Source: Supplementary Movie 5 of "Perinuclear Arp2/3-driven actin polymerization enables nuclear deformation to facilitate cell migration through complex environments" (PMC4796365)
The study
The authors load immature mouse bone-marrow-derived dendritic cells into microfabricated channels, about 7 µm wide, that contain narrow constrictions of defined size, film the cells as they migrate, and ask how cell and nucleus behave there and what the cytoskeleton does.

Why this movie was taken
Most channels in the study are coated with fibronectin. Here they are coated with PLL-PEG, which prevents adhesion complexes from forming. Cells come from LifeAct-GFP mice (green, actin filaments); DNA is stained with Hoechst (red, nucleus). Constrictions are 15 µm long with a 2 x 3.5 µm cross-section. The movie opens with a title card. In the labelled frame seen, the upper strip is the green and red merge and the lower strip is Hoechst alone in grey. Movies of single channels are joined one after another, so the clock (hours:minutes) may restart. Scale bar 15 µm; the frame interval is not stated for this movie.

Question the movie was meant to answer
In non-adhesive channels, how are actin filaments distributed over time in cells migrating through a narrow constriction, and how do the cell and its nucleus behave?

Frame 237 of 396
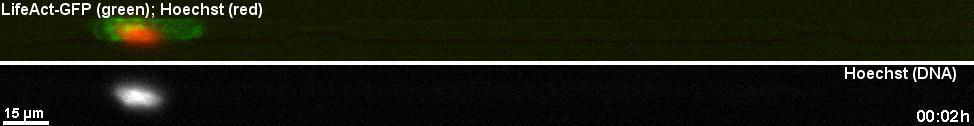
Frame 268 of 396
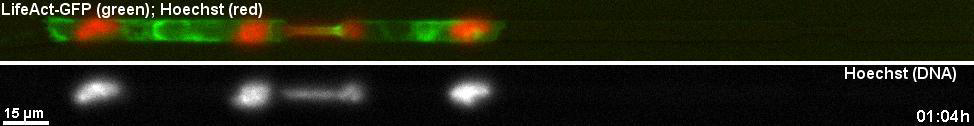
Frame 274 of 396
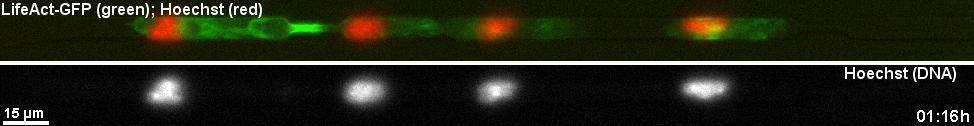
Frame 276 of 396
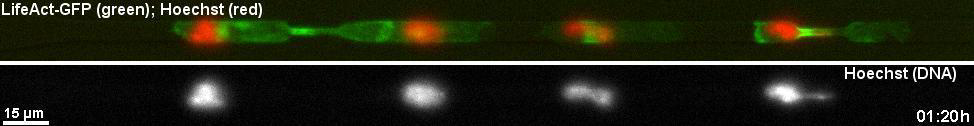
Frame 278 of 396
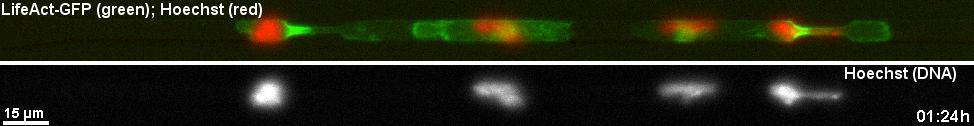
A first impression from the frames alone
An actin band sits at the waist of a lobed nucleus with no constriction around it. Seen: at 00:26 the nucleus in the wide channel has a bulky body and a narrow DNA extension pointing forward, with bright LifeAct-GFP at the junction; at 01:20 the leader's bent nucleus has actin between its lobes; at 00:32 in channel 1 a bright patch overlaps the bent nucleus. Inference: the cell may carry an internal actin structure that indents or divides the nucleus, and the perinuclear actin seen in constrictions may be this same structure concentrated. It could be actin around the centrosome in the nuclear notch (leukocytes are known to have centrosome-linked actin), or cytoplasm filling the cleft between lobes in a widefield projection.

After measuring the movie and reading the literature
Actin patch beside nucleus outside the narrow constrictions
Between constrictions, 8 of 10 tracked dendritic cells carried a bright actin patch against or over the nucleus, but only a few had it in a nuclear notch, and nothing shows that it bends the nucleus.

What could not be tested comes first. These files have no volume dye, optical sections, centrosome or envelope marker. The timing test found no lead of actin over nuclear shape, and the CK666 comparison is inconclusive. So the idea that actin indents or divides the nucleus remains untested, and I give it about 12%.

The actin itself is real. In channel 3 the first cell leaves a constriction, and for six frames (10 min) a 4-6 um LifeAct band lies where the nuclear body meets a forward tail. It is 3.4-4.7 times the 95th percentile of the same cell's nucleus-free signal, more than cytoplasm filling a cleft should give, since nucleus-free regions span the channel. The brightest DNA is dark in green, against bleed-through, and saturation is slight.

Across the movie, 8 of 10 cells carry such a patch in the wide channel for at least two consecutive frames, and 7 of 10 carry a stronger one for at least three (I joined track fragments into cells). Two followers do not.

The waist position is much narrower. Pooled, patches on lobed nuclei are nearest the concavity in 16 of 32 frames against 8 expected, but 13 of the 16 come from two cells. In the leader only one patch of 11 lies within 3 um of the concavity centroid. The channel 1 cell scores 0 of 4, its patch lying over a DNA lobe. Patches also occur on 33 of 106 round nucleus-frames, and most concavities hold no excess green. Frame 276 shows the following cell, not the leader. A nucleus left bent by squeezing, with actin occupying the space, fits as well.

On fibronectin, wide-channel patches recur, some in notches, though weaker; one high-resolution cell shows none clearly.

The source paper marks actin at the bend of a DC nucleus in collagen and in fish myeloid cells. Its PLL-PEG montage shows wide-channel actin over the nucleus, unlabelled. Its plots average actin around the nucleus. The nearest paper I opened describes a central actin pool in confined DCs that needs no adhesion; another describes an Arp2/3 cloud beside the nucleus. What is left is the setting: the former saw no obvious accumulation in straight channels.

I judge this a known structure in a new setting, about 65% likely the central/perinuclear pool. To decide: z-sections with volume, centrosome and envelope markers, then acute Arp2/3 inhibition while a nucleus is bent.

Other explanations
1. The nucleus stays bent after squeezing and actin merely occupies the free space (about 50% for the notch association; compatible with a real pool). For: the first band directly follows constriction exit; no patch-shape lead in time. Against: fade at 267 then rounding at 268, once only.
2. Passive cytoplasm in projection with no F-actin enrichment (about 8%). Against: in the leader the patch is 3.4-4.7 times the 95th percentile of full-height nucleus-free signal. For weaker patches (ratio 1.5-2) this is less decisive, and no volume dye exists.
3. Hoechst bleed-through or display artefact (about 2%). Against: checks.
4. Centrosome-nucleated actin proper (about 25%, overlaps the best explanation). Known in lymphocytes (PMC4802043, abstract only); no marker here.
5. Cortical ring, or dorsal/ventral actin seen over the nucleus (about 20%). For: channel 1 frames 53-57 overlie the DNA lobe, and round nuclei carry patches too. Not separable without z-sections.

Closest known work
Nearest: PMC12307229 (opened): central actin pool in confined DCs, adhesion-independent, near MTOC and organelles. What is left as new: a patch in a straight 7 um channel, where that paper saw no obvious accumulation, in 8 of 10 cells here; and its lying in a nuclear notch in a few cells, which the passages read do not discuss. PMC11224020 (opened at passages): Arp2/3 perinuclear actin cloud on or beside the nucleus under flat 3 um confinement, also in about 10% of controls. PMC4796365 (source, opened): actin at nuclear deformation in gel and medaka. Abstract only: PMC4802043 (lymphocyte centrosomal actin), PMC12889812 (zebrafish neutrophil central actin).

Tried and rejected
A check panels tracked the clock text (discarded). A check missed channel 4; its notch-mean test went against the finding (notch/nucleus green 0.94 over 175 nucleus-frames). Timing test: no lead. Per-cell location test: only two cells carry it. Patch-shape correlation near zero in channels 1, 4, 5 and positive or zero in 3 of 13 tracks. Colour-merge scores in checks are not comparable in absolute value with; s4 solidity is unreliable (bright chromocentres). CK666 comparison inconclusive after inspection. Search for actin in leukocyte nuclear clefts: nothing closer.

